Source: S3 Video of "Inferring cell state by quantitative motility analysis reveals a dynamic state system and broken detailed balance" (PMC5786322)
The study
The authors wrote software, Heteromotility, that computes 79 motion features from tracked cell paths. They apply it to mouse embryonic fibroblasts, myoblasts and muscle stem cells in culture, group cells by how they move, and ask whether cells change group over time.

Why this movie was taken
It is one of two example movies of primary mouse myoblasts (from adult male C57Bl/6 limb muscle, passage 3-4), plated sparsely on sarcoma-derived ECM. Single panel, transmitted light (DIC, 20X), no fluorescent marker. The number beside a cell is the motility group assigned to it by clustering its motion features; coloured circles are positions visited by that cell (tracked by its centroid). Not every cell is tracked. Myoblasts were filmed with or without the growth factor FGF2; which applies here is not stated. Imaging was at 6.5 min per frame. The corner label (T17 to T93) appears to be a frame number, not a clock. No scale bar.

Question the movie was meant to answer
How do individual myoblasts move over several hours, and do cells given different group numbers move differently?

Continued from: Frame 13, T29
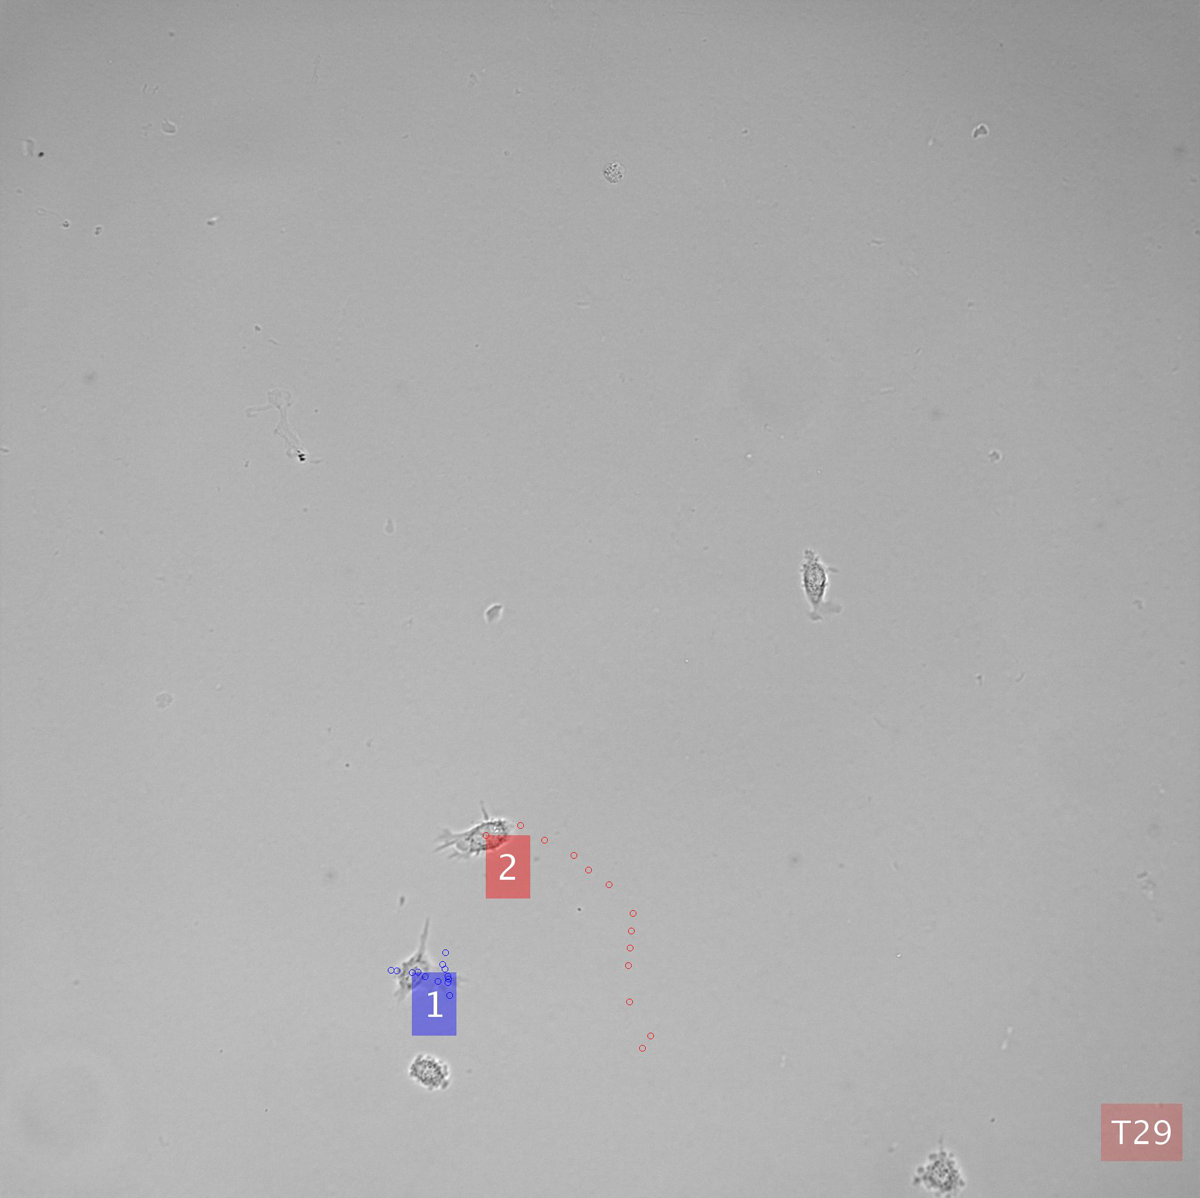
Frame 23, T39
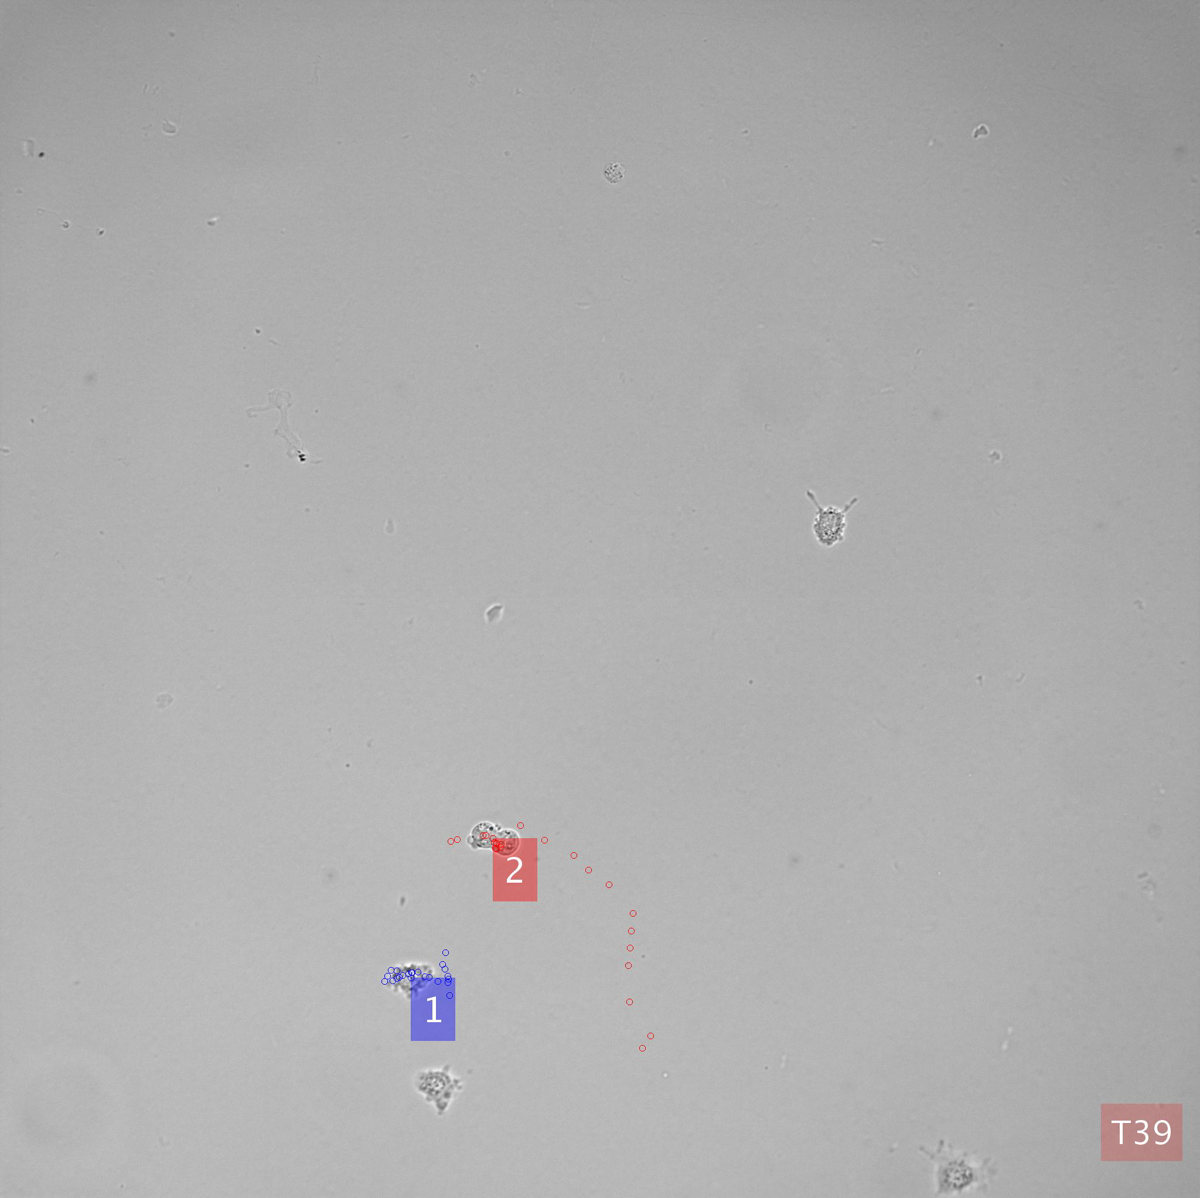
The group 2 myoblast stops migrating and divides. It takes roughly one more body length's travel along its heading as its fan of processes retracts, then briefly sprouts thin processes on several sides and shifts back. By T34 it is round and nearly stationary, and at T39, about 30 minutes later, it is two rounded lobes joined at a narrow waist. No neighbour was close enough to have collided with it, so this is almost certainly cytokinesis, though chromosomes are not resolved. Dividing cells generally weaken their matrix adhesions and stiffen the actomyosin cortex, which then constricts between the daughters. The pause therefore reflects the cell cycle, not failed polarity, and its track now mixes migration with mitosis.

The group 1 cell keeps sprouting and collapsing processes, shuttling within about one cell length with almost no net travel. The untracked myoblast below also repolarises repeatedly, so rounding alone did not predict division in these cells.

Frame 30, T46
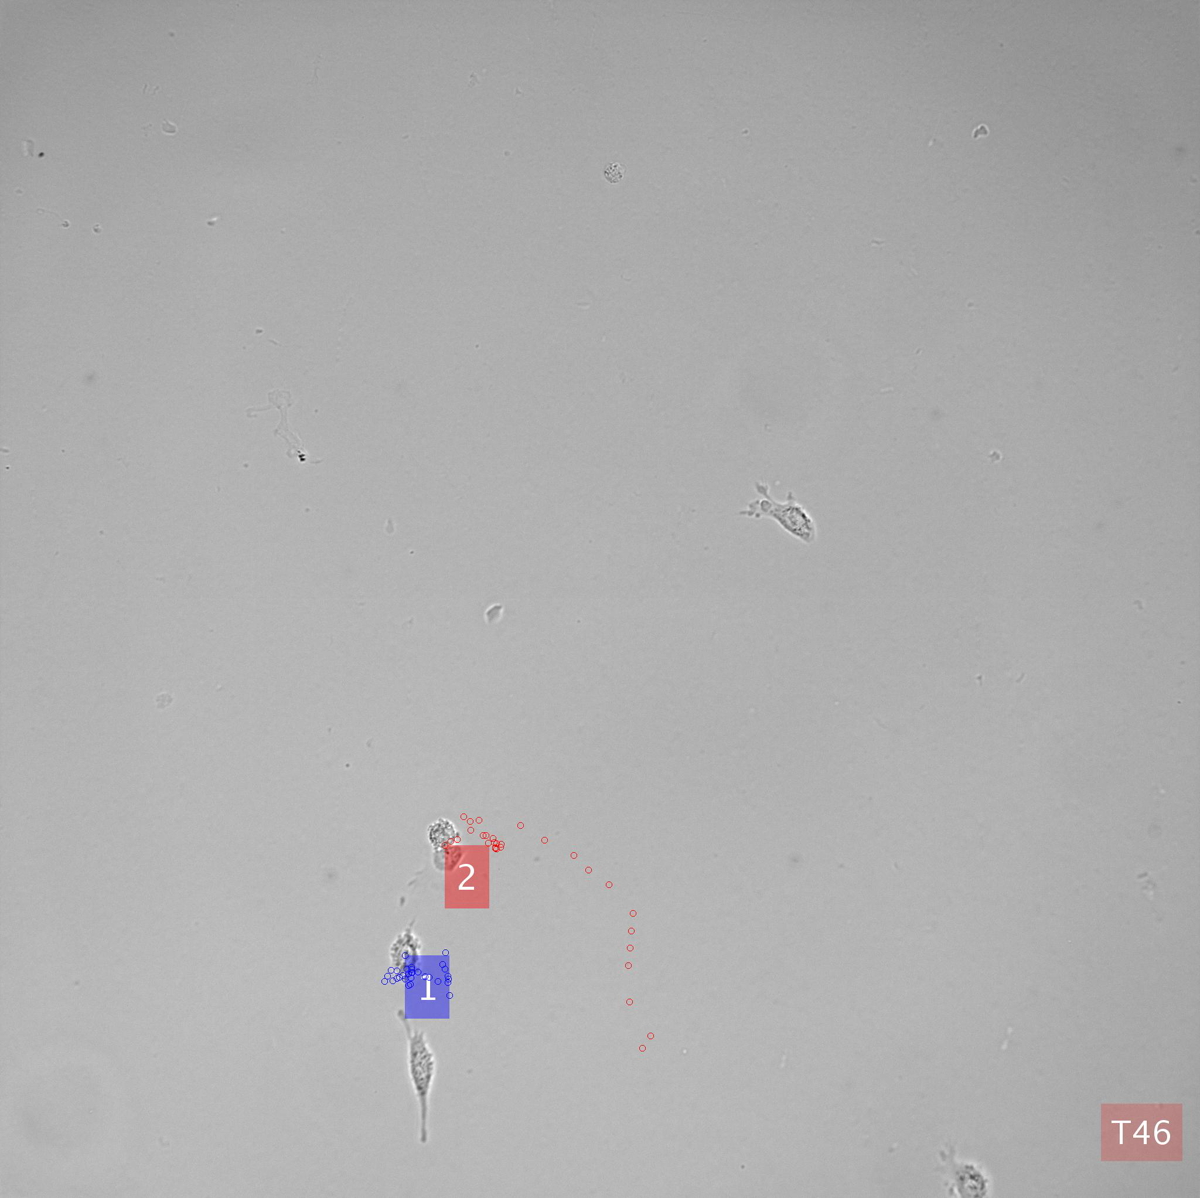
The two lobes of the group 2 myoblast stay together for about 45 minutes. If they are daughters, they have not separated, and one marker still tracks both, so its roughly one-cell-diameter shift partly reflects pivoting of the pair. One lobe stays round; the other looks flatter and sends out a thin process at T45, with faint ones at T46, probably rebuilding adhesions after mitosis. Daughters often remain linked by a bridge for an hour or more, but one cell with a large bulge could look similar, so my "almost certainly cytokinesis" should be "probably" until they part.

The group 1 cell spreads transient, wispy processes, then elongates with a thin process toward the pair, yet advances only about half a cell width.

The untracked myoblast below rounds up for about 20 minutes without dividing, then becomes a two-ended spindle within two or three frames. One arm now comes close to the group 1 cell; contact is not resolved, but isolation can no longer be assumed.

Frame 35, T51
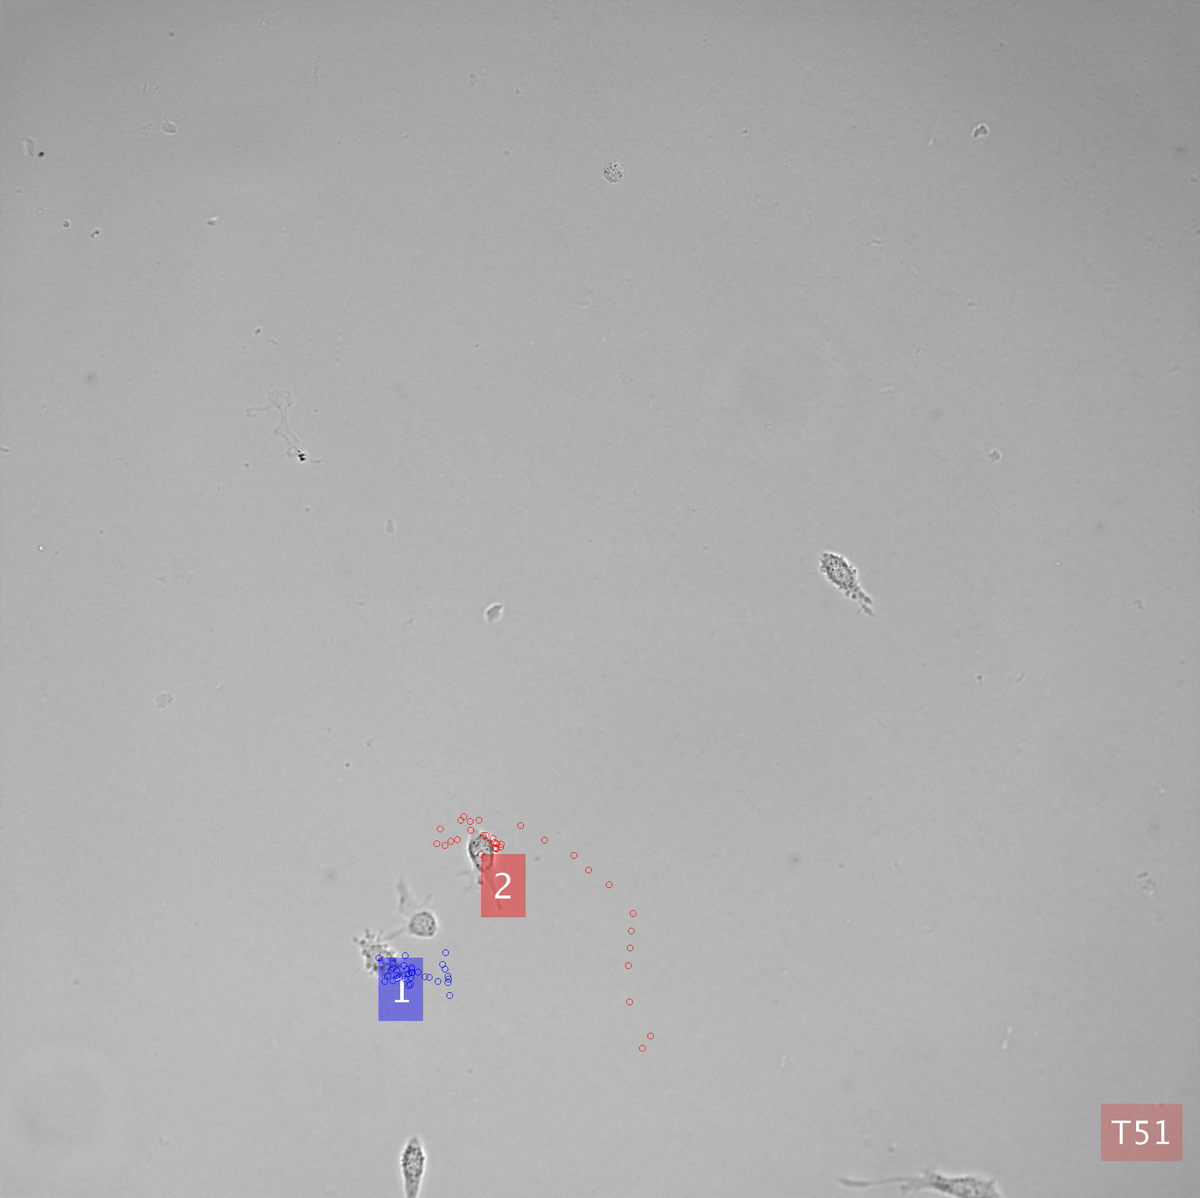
The group 2 myoblast completes its division, so the two lobes were daughters and "cytokinesis" no longer needs the "probably". At T47 one daughter, untracked, stretches away from the other, which stays round and keeps the track; by T48, about an hour after the waist appeared, a clear gap separates them. The stretched daughter's pull may have helped break any remaining bridge, which tension can do in human fibroblasts (PMC5823655), though in epithelial cells high bridge tension can inhibit the cut (PMC9730121).

Both then resume protruding. The tracked daughter elongates and moves about one cell length back over the mother's path, so the track now joins mother and one daughter. Its sister becomes compact for about two frames, turns into a long spindle within one, then rounds up with a process reaching the group 1 cell's edge, possibly touching it.

The group 1 cell remains ruffled and many-sided, drifting under one cell length. The untracked myoblast below stretches an arm to it at T48, then loses that arm and moves off the opposite way. This resembles contact inhibition of locomotion, but ordinary rear release would look the same.

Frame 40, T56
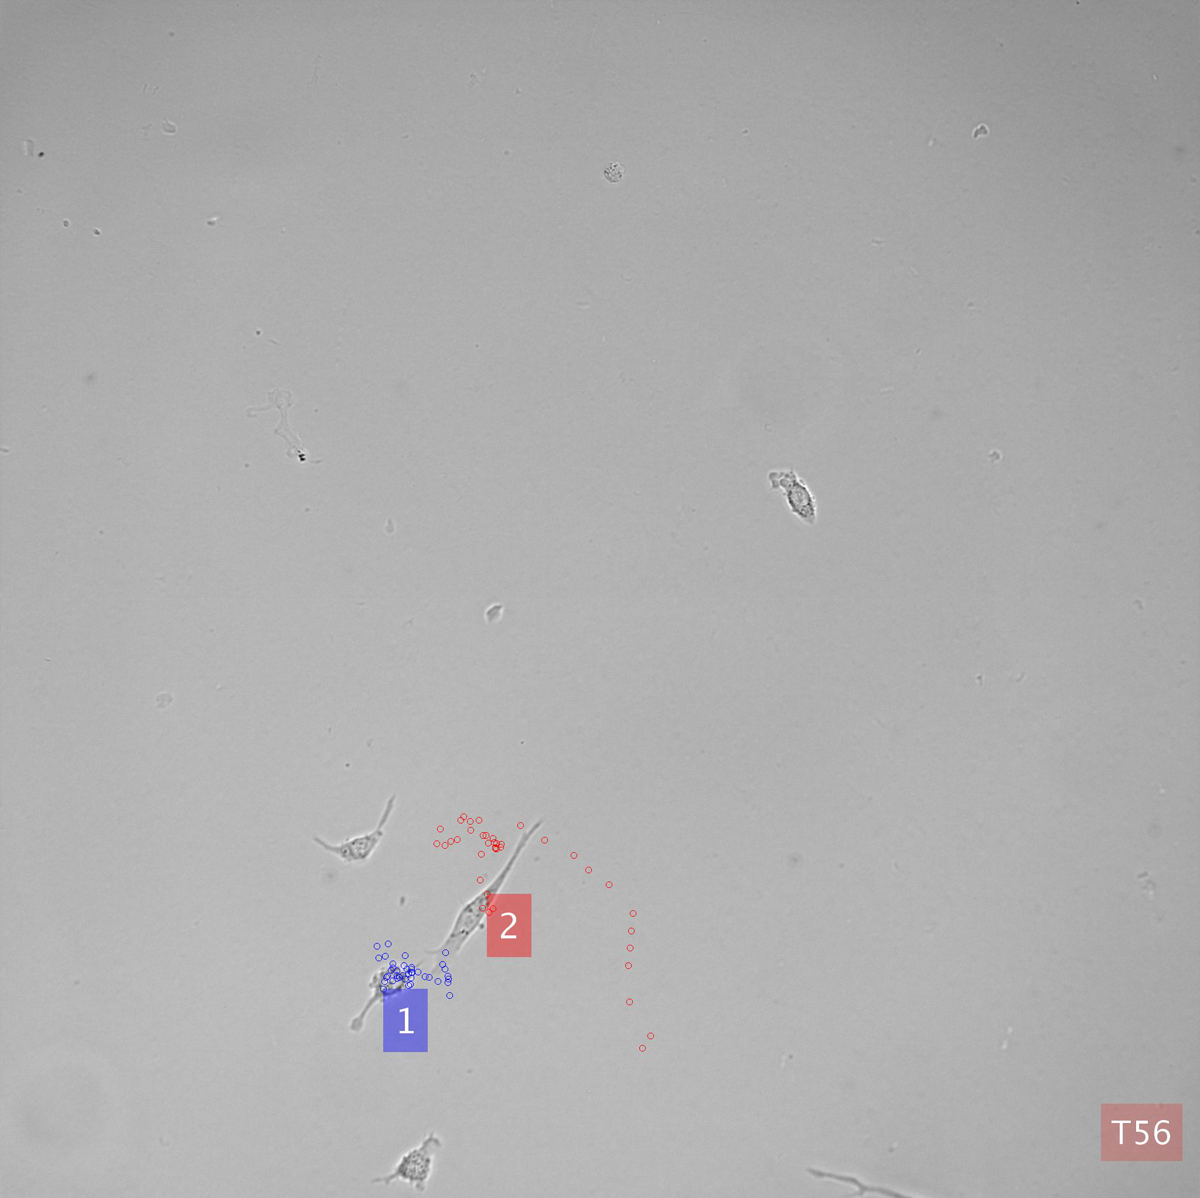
The sister daughter meets the group 1 myoblast, then turns and leaves it, behaviour that fits contact inhibition of locomotion better than the earlier case. It pulls up along its touching process and lies compact against that cell by T53. At T54 it elongates directly away, and by T56 a clear gap separates them. In other cells, contact suppresses protrusion locally, through Rho-family signalling, and shifts the front to the free side. One encounter cannot exclude a chance reversal. The two cells separate rather than fuse, as expected of proliferating myoblasts.

The tracked daughter travels about one body length toward the group 1 cell, then stretches within one frame into a long two-ended spindle and nearly stops, probably because opposing adhesions balance its traction. Its near end reaches the group 1 cell's edge around T55.

The group 1 cell then extends a bulb-tipped arm on its far side, possibly a response to contact. Its net shift is only about half a cell, and a centroid measured while cells abut may be unreliable.

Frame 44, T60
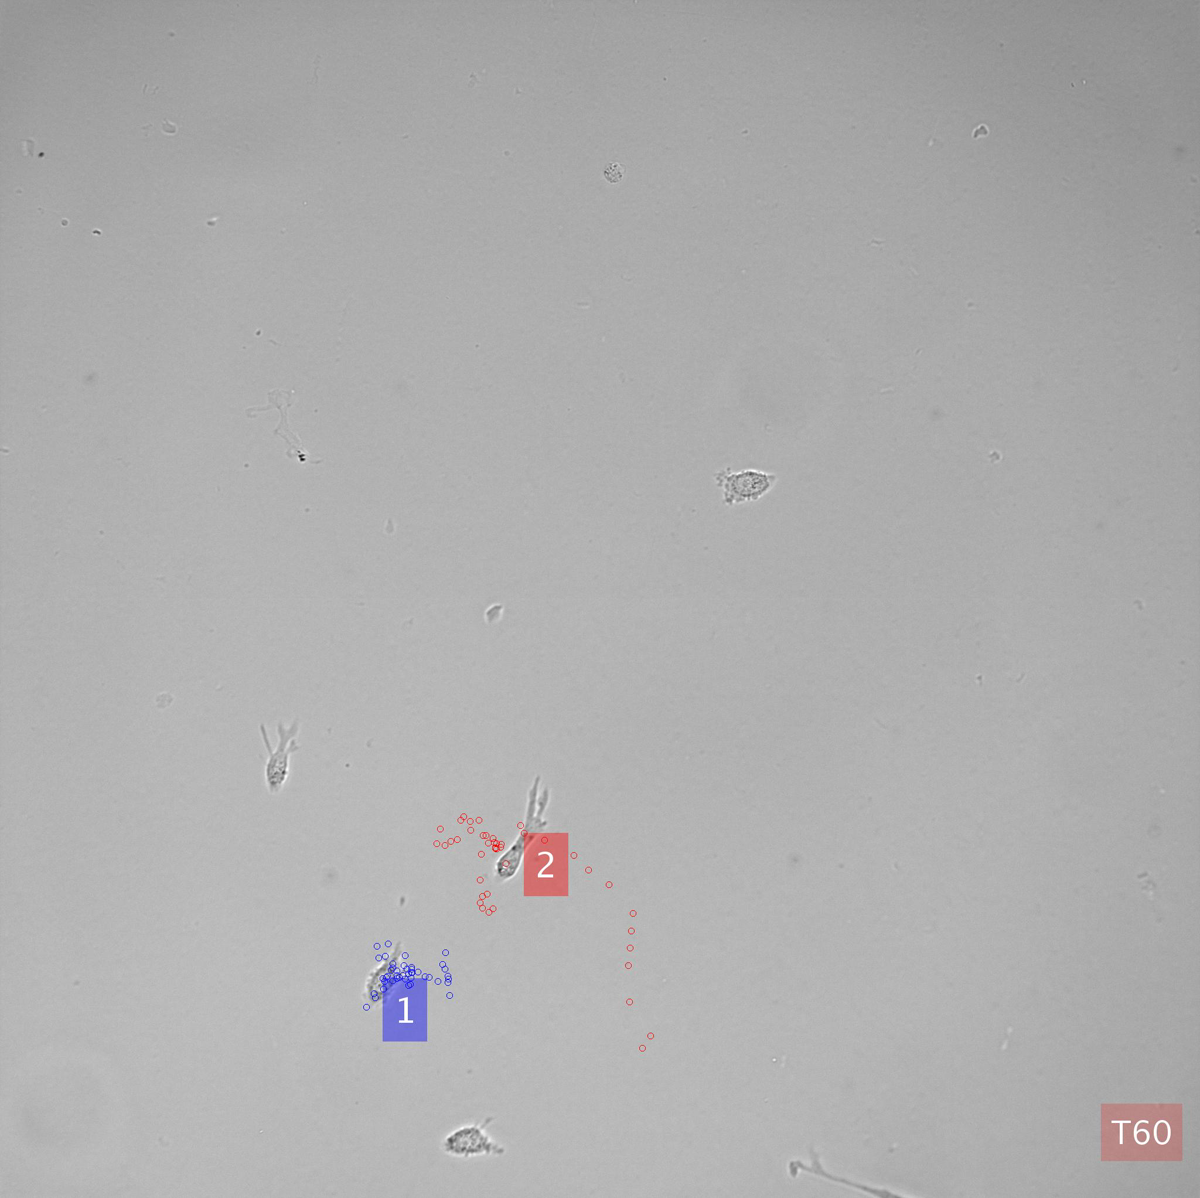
The tracked daughter breaks its traction deadlock and leaves the group 1 myoblast. It stays stretched and almost stationary through T58, its near end narrowing and drawing off that cell. By T59 the end has retracted into a rounded rear, and the body takes two equal steps, about one body length in all, along its far arm. This supports opposing adhesions as the cause of the stall. Contact may have favoured loss of the near adhesions, but contraction alone could do it. By T60 the arm's tip has split in two, so the front is being remodelled.

The group 1 cell fans spikes on its free side at T57 and shifts that way, then collapses, rough and probably blebbing, and returns to where it started as its neighbour leaves. Any contact response was brief and looks like its usual shuttling.

The sister passes through a many-sided shape, then becomes one-ended and continues away roughly two body lengths. Both daughters travel while the group 1 cell does not, so mobility resumed after division.

